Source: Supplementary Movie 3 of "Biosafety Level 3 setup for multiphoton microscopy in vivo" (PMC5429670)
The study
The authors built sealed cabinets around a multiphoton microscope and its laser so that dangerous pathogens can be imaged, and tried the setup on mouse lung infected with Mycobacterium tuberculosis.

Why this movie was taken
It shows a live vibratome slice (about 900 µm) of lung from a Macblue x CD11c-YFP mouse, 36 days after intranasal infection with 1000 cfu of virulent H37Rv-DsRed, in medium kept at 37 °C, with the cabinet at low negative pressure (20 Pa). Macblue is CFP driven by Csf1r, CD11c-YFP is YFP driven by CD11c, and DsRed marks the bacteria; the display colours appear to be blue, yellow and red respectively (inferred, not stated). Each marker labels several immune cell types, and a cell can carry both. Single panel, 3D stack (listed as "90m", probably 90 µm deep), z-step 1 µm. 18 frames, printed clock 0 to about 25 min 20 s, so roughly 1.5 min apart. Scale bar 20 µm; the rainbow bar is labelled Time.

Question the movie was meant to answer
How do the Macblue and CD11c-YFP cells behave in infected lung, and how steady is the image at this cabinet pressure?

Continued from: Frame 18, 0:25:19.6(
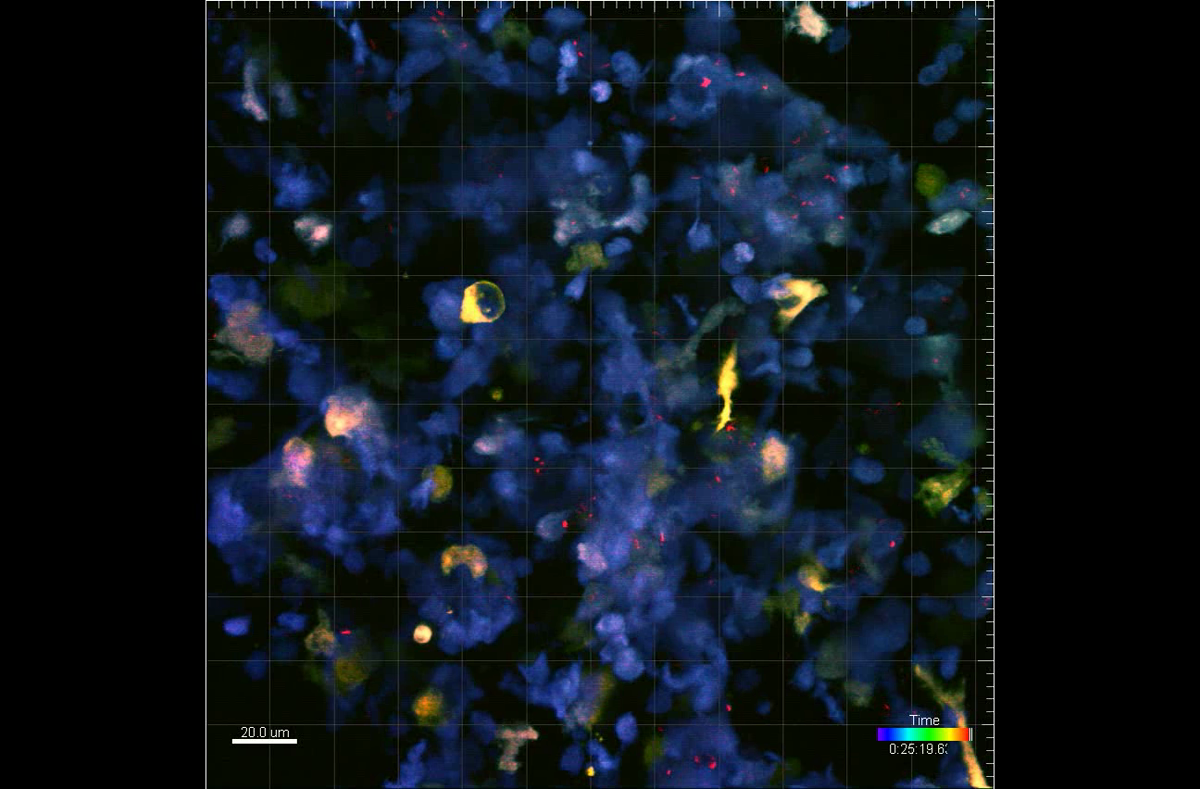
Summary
Five weeks into tuberculosis, this lung holds dense infiltrate: mostly anchored Macblue masses, fewer YFP-positive cells, and scattered DsRed bacilli. Without circulation, only cells already in the slice could respond. Their dominant behaviour was probing in place, with little migration.

One lobulated Macblue cell crawled about 14 µm between 1:29 and 5:57, stretching and regathering, then stopped against a round pair. Another shifted about 5 µm by 13:24 as a compact ball, then fell back about 3 µm by 16:23. A YFP spindle, probably a dendritic cell, lengthened from about 16 µm at the start to 22 µm by 8:56; its process drew back once, about 2 µm, and by 25:19 ended as a fine tip beside a bacterial cluster. A branched YFP cell withdrew arms and lost over half its bright area by 20:51, then partly regrew. Another YFP cell spread by 5:57, hollowed out, closed a ring around a large chamber by 13:24, and kept it while shifting 4-5 µm back and forth beside a Macblue lobe that moved likewise. Such reshaping probably relies on actin and myosin. A Macblue cell kept a bacterium at its edge, but no uptake was demonstrated.

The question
Partly answered. Most Macblue and YFP cells remain anchored; a few crawl or remodel. Frames 0:00 to 5:57 show crawling, 0:00 to 13:24 process extension, and 13:24 to 25:19 the persistent chamber. Isolated round cells and most bacilli end within about 2 µm of their starting positions, and shared drift never exceeds about 2 µm, so the tissue is steady enough to resolve individual motility.

This movie alone cannot show what 20 Pa contributes. The companion 90 Pa movie, from a different field with no usable clock, had similar shared drift of about 1 µm, so it gives no evidence that low pressure steadies the image. Many isolated Macblue cells fade without moving, one by about 80%, while bright YFP cells do not. Macblue cells also fade in the uninfected companion, so bleaching or slice damage is likelier than infection, and the dwindling DsRed signal should not be read as bacterial killing. One slice cannot establish typical speeds, and overlapping signals in the stack leave bacterial uptake unresolved.

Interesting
First, the chambered YFP cell. A closed chamber formed by 13:24 and travelled with the cell, which favours a large vacuole from fluid uptake; the Macblue signal inside probably came from a cell at another depth. A wrapped neighbour or early death remains possible. I am sure of the ring, but only moderately of the vacuole. Optical sections, fluid-phase dextran and a membrane-integrity dye would separate these.

Second, the lobulated cells. They bleb, become compact, and by the end cover about half their early area and are much dimmer. They could be monocytes that move by blebbing and then arrest, or cells that move and later die; shrinkage fits death, while bleaching could explain the dimming. Neutrophils are less likely because they carry little Macblue reporter [PMC4521583]. I am confident that one crawled; the other may only have been jostled. Nuclear dye, Ly6G staining and a caspase reporter would help.

Third, the YFP spindle's process grew toward DsRed bacilli, drew back, and returned to stop beside them. This could be local sensing or chance probing; one example gives low confidence. Comparing process directions around many bacterial clusters with randomised positions, and with uninfected slices carrying beads, would test attraction.

